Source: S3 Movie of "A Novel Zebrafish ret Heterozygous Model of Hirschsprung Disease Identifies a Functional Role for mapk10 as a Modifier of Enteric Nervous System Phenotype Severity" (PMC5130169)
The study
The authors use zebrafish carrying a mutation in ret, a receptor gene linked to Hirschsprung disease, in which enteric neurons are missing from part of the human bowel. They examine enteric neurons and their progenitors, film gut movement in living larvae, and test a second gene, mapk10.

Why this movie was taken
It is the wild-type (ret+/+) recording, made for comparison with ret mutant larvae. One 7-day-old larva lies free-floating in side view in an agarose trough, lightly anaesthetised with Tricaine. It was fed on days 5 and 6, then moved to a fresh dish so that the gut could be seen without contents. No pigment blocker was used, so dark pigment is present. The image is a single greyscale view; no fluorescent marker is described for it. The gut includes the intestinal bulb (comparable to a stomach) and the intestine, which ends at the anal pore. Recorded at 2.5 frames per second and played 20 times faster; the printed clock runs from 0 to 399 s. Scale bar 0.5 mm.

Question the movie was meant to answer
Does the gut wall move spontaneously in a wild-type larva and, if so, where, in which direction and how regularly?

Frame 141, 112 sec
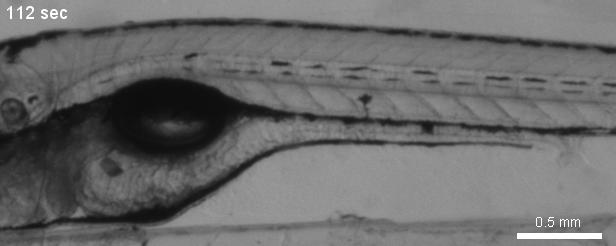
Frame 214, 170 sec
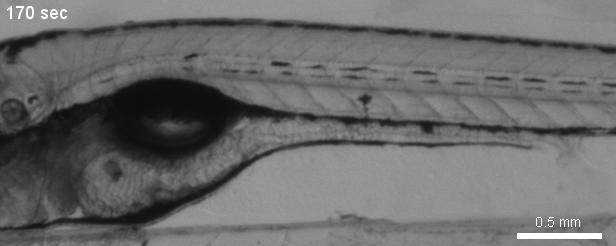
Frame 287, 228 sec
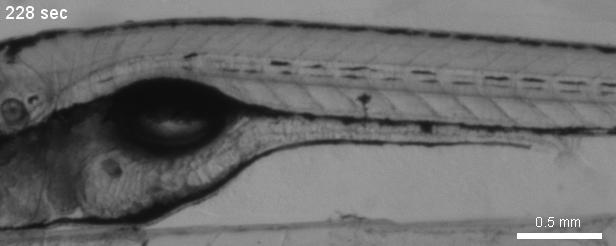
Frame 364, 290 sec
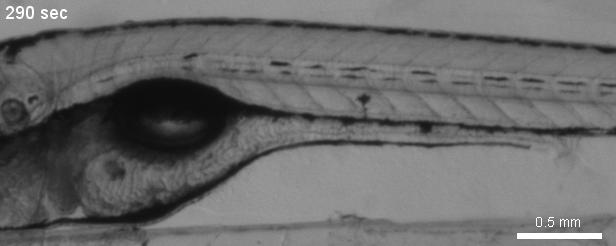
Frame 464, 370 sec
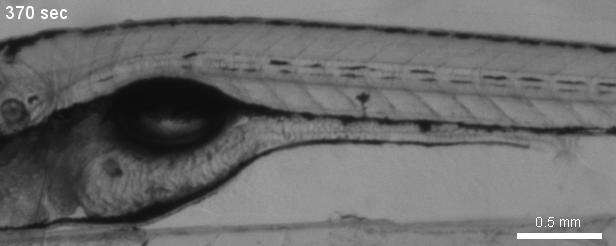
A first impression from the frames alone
Bulb restarts recur about every 120 s, giving a possible slow supercycle. Seen and timed in the notes: each lull ends with a nearly simultaneous deformation of most of the bulb, at about 111, 230 and 353 s (119 and 123 s apart), followed by rostral activity. The kymograph shows abrupt disturbances near frames 138, 290 and 443. The notes treat the lulls as irregular pauses. The spacing instead suggests three nested rhythms: rostral waves at about 12-14 s, caudal waves at about 40 s and a bulb on/off cycle at about 120 s. Established: fasting vertebrate guts can alternate quiet and active phases, usually far more slowly. Inference: the larva may have a fast burst cycle driven by enteric neurons or by slow modulation of pacemaker cells. Only three restarts are seen, so chance is possible.

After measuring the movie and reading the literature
Fish stomach-like gut churns in two-minute bouts
In one resting wild-type zebrafish larva the stomach-like bulb churned in bouts that restarted three times about two minutes apart, a pattern the source paper itself marks with brackets in its figure for this recording and reports as lost in larvae lacking most enteric neurons.

The key tests of mechanism cannot be run here: there is one wild-type larva, about three cycles and no nerve block. What is seen is that its intestinal bulb works in bouts rather than steadily. I measured how much bulb tissue stretches and shears between frames, which ignores rigid movement of the fish. Strain peaks at about 110, 230 and 353 s, 3 of 3 restarts named by the reader, and is low between; its autocorrelation peaks at 121 s. The envelope of the 12-14 s waves gives 120 s.

The details are weaker. Only 1 of 3 restarts is near-simultaneous: the second builds from about 211 s and the third spreads from the junction. By threshold the gaps are 115 and 132 s. The rhythm beats noise models at p 0.02-0.03, and equal gaps arise by chance about 4% of the time.

Body movement is not cleanly excluded. The trunk moves at 3 of 3 restarts. The bulb rises 4 s earlier in two of them and together with the trunk in the third. Trunk speed also precedes bulb strain by 21 s (r=0.43). After removing trunk speed the periodicity survives, with p 0.045.

Neither other movie shows a significant two-minute rhythm (0 of 2). The heterozygote has three bouts by eye; in the homozygote, 17-18 s waves run nearly continuously for over 200 s, then weaken and resume.

The source paper already contains the finding. Fig 3A, made from this movie, brackets the retrograde bouts, starting by my reading at about 90, 216 and 348 s, beside my 'on' times of 98, 213 and 345 s. The text calls them cyclical, and Fig 3C scores 11 of 14 wild types as cyclic and 0 of 11 homozygotes. The passages read give no period. S1 and S2 Figs show neurons, not movement.

The best explanation is that these are the authors' cyclical bouts. Gating by enteric neurons is supported by their ret data but remains inference. Mouse intestine offers a parallel: nerves cluster contractions into a minute rhythm, and nerve block makes them nearly uninterrupted. Nothing here supports a fasting cycle.

One unreported possibility, that every third caudal wave coincides with a restart, fitted near the junction. Timed further down the gut it held in one of two windows, and bout 'on' times did not fit. I rate it unlikely. The authors' 16 min recordings could settle period and coupling.

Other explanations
1. Body movement triggers or partly mimics the restarts (about 12%). For: trunk speed peaks at 114, 233 and 354 s; trunk leads bulb by 21 s, r=0.43; at 353 s trunk and bulb rise together. Against: strain ignores rigid motion; bulb rises first in 2 of 3; periodicity persists, weakly, after regression. A common driver, or the gut moving the floating fish, is not excluded.
2. Equal spacing is chance in irregular bouts (about 35% as to period; compatible with the best explanation). For: three restarts, p 0.02-0.045, het not significant. Against: similar bracket spacing in Fig 3A for WT and, on my reading, het (about 125-128 s).
3. Restarts are every third caudal wave (about 6%). For: waves timed at the junction start near 112, 231 and 358 s. Against: re-timed further down the gut, it held in 1 of 2 windows (within 5 s for 3 of 3; p 0.012 random, 0.094 shifted) and failed in the other, where no wave was detected near 230 s; bout 'on' times match in neither.
4. Light Tricaine sets the bout pattern. Untested; same dose described for all larvae.

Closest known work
Nearest: PMC5130169 (source; opened): same bouts, same larva, bracketed and scored cyclic or continuous. Left as new: only the approximate period and unevenness of restarts measured here.
PMC7817771 (passages opened): mouse small intestine, myogenic contractions clustered by enteric nerves into a minute rhythm; TTX gives more or less uninterrupted contractions. Same logic; differs in species, gut region, period, ex vivo.
PMC8821699 (passages opened): zebrafish intestine, weak caudal movements 1-2 per min plus slower strong events (mean interval 175 s at a bolus); not bulb bouts.
PMC11611181 (passages opened): mainly retrograde waves in the 7 dpf anterior intestine; no slow cycle in passages read.
PMC6357389 and PMC5331947 (passages opened): zebrafish gut contractions and ENS loss; no bout cycle in passages read.
PMC3088688 (abstract only): guinea-pig jejunum, 40-60 s activity episodes separated by 40-200 s quiet, abolished by ENS block.

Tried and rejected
Raw frame differences were confounded by sway and replaced by optical-flow strain. A first flow run gave no result and was redone smaller. My earlier claim that the bulb always moves before the trunk was wrong: it holds in 2 of 3 restarts, and a 21 s trunk lead exists. My three-to-one idea was tested away from the junction and mostly failed. Positive control: the same strain measure finds the visible 17-18 s waves in S5.

